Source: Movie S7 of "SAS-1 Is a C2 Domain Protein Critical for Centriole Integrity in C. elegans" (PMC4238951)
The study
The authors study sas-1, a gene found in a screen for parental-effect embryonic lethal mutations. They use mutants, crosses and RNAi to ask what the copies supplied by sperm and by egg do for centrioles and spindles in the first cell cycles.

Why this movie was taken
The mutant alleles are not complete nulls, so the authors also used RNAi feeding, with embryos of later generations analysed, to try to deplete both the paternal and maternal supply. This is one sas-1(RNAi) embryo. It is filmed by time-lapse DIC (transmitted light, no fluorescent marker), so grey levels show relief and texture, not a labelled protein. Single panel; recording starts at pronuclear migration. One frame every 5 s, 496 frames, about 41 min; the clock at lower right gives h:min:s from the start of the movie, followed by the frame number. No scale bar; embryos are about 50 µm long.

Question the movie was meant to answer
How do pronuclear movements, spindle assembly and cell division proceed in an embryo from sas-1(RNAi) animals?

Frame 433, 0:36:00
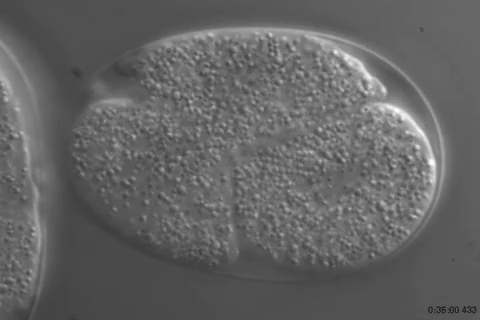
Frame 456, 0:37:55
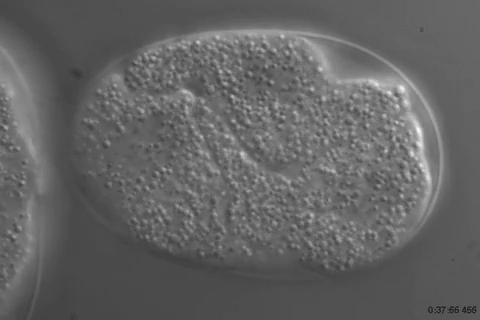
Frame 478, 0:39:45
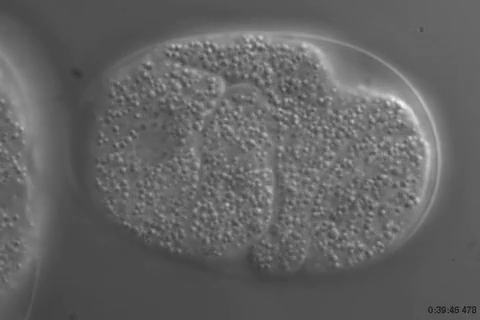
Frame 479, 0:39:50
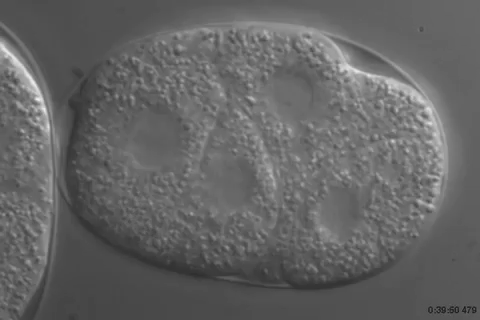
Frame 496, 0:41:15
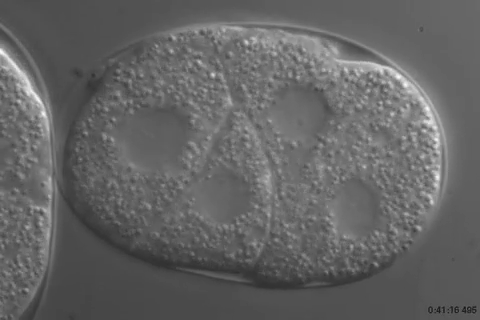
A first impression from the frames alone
The late notch may be an extra cleft within the AB daughter, because a second membrane-like line reaches the posterior flank where the old AB-P1 junction would lie. Seen: at 36:30 the AB daughter's tip meets P1 far posteriorly on the outer flank. At 37:40-37:55 a corner and small indentation remain near that place, while a new, deeper notch opens roughly 8 µm further anterior, in surface that appeared to belong to AB. At 39:45-40:00 a faint straight line runs inward from the posterior flank, a few µm from the old junction and separate from the notch. The notes take the notch as the junction between the AB daughter and P2 and do not explain this line. Inference: the line may be the surviving outer part of the AB-P1 boundary, so the cytoplasm between notch and line would be AB-derived. AB would then have made a second cleft, from an extra pole, an unstable cortex or strong tension. The missing border between the upper AB daughter and the posterior nucleus would need re-reading. A simple membrane fold or a tilted P2 boundary is also possible, and I cannot trace the line to an inner end.

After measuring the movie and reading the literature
A cell draped over its dividing neighbour folds
In one sas-1(RNAi) worm embryo, the outer surface of a daughter of the anterior cell formed a second notch separate from the border with its neighbour, and granules kept moving beneath the notch, so it looks more like a fold or neck than a completed cut; the cause was not tested.

What is missing comes first. There is no membrane marker, z-stack or tubulin, no perturbation, no tracing control in wild type, and no second sas-1(RNAi) embryo at this stage. The mechanism is therefore untested, and every claim concerns one embryo.

The geometry reported by the first reader is there. As AB divides, its posterior daughter spreads over P1, and the outer AB-P1 junction sweeps from (325,67) at f420 to (396,121) at f441. A second indentation starts independently at about f432-440 and deepens, while a corner persists near (400,107), about 8.5 µm away. Wild type shows one indentation in the same kymograph, and Movie S6 none extra by eye: 0 of 2 testable movies repeat it.

Is the cytoplasm behind the notch AB-derived? At f452-454 the internal AB-P1 line aims at the posterior corner, not the notch. Granule texture traced back from f474 to f441 puts 9 of 10 upper lobe points in AB and 12 of 12 P2 points in P1. However, in the row at the height of the late line, 0 of 5 points land clearly in AB; one is on the junction and four are slightly on the P1 side. Error is 3 px in the median but 5-9.5 px at several points near the notch and rim. An AB origin of the upper lobe is likely; its lower edge is uncertain. The line at f479-482 may be that edge, but it appears only after a refocus and does not visibly join P2's left border.

A second cleavage of AB is not supported. Texture moves posteriorly beneath the notch in 7 of 7 windows, at 1.9-3.8 µm/min; no inward membrane is found; both AB daughters show one nucleus. A shallow or regressing furrow, or an extra pole, is not excluded, and the paper reports tripolar spindles after SAS-1 loss.

The preferred account is a fold or neck in a cell that lies over P2 while part of it drops into the cleft between EMS and P2. Timing speaks partly against this as the sole cause: the notch begins before the wedge and before P1's lower cleft. A telophase bulge of AB may have started it.

The paper's figures for this experiment, 4 and S6, do not show it; the Figure 4E stills end before AB divides. The nearest paper opened explains four-cell shapes through surface tension and shell confinement. What is left is a description of one unusual cell shape, of modest interest.

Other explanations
A) Extra furrow in AB from an extra pole or unstable cortex (about 0.15). For: the paper reports tripolar spindles after SAS-1 loss; the notch starts during AB telophase. Against: 2 of 2 AB daughters show one visible nucleus at f479-496; no third pole seen at f405-432 (DIC, weak); no membrane behind the notch; flow below it. A shallow or regressing furrow is not excluded.
B) Polar bulge or bleb of AB at telophase (about 0.35, may combine with the best reading). For: early onset, rounded tip at f435-441, bleb at f449-455. Against: alone it does not explain the later deepening.
C) The notch is the AB-P1/P2 junction (about 0.12). For: it sits near the wild-type ABp/P2 angle (about -65 to -75 degrees), one focal plane, 5 of 5 points in the y=135 row on or below the junction. Against: two indentations coexist; 9 of 10 upper points trace to AB.
D) The late line is a fold or an internal feature of P2 (about 0.3). For: visible about 30 s, only after refocus, not joined to the P2 border.
E) Focus artefact (about 0.05 for the notch, which grows smoothly over about 20 frames before the jump). Its depth and the line's appearance do depend on focus.

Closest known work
Nearest opened: PMC12236823 (keyword passages): ABa, ABp and EMS compact through tension at free surfaces, P2 is initially excluded, and the shell forces ABp-P2 contact. Same: four-cell shape set by tension and confinement. Left as new: only the description of a two-lobed AB daughter with a second surface notch in one sas-1(RNAi) embryo. PMC4238951 (source, opened): same movie, no reading of cell outlines. PMC12141670 (opened, keyword passages): multipolar spindles after SSNA-1 loss, mostly after the two-cell stage; no extra cleft in the passages read. PMC7401816 (opened, keyword passages): polar relaxation and cortical flow, relevant to a polar bulge. Abstracts only: PMC3254656 (AB cortical tension), PMC5769634 (cell arrangement and eggshell shape), PMC6054530 and PMC11536048 (cell-type differences in cytokinesis).

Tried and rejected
Granule-variance maps to find membranes: too noisy. First contour script failed. Notch depth after about f455: contour jumps to the shell. Comparison across f478/479: refocus. Search for a third AB pole, f390-432: none seen, no power in DIC. A claim in my first draft that 14 of 15 lobe points trace to AB is withdrawn: read against the junction at f441, it is 9 of 10 for the upper rows and 0 of 5 clearly in AB for the row y=135. Literature searches on neighbour deformation, ectopic furrows, lobes and ABp protrusion gave no match.

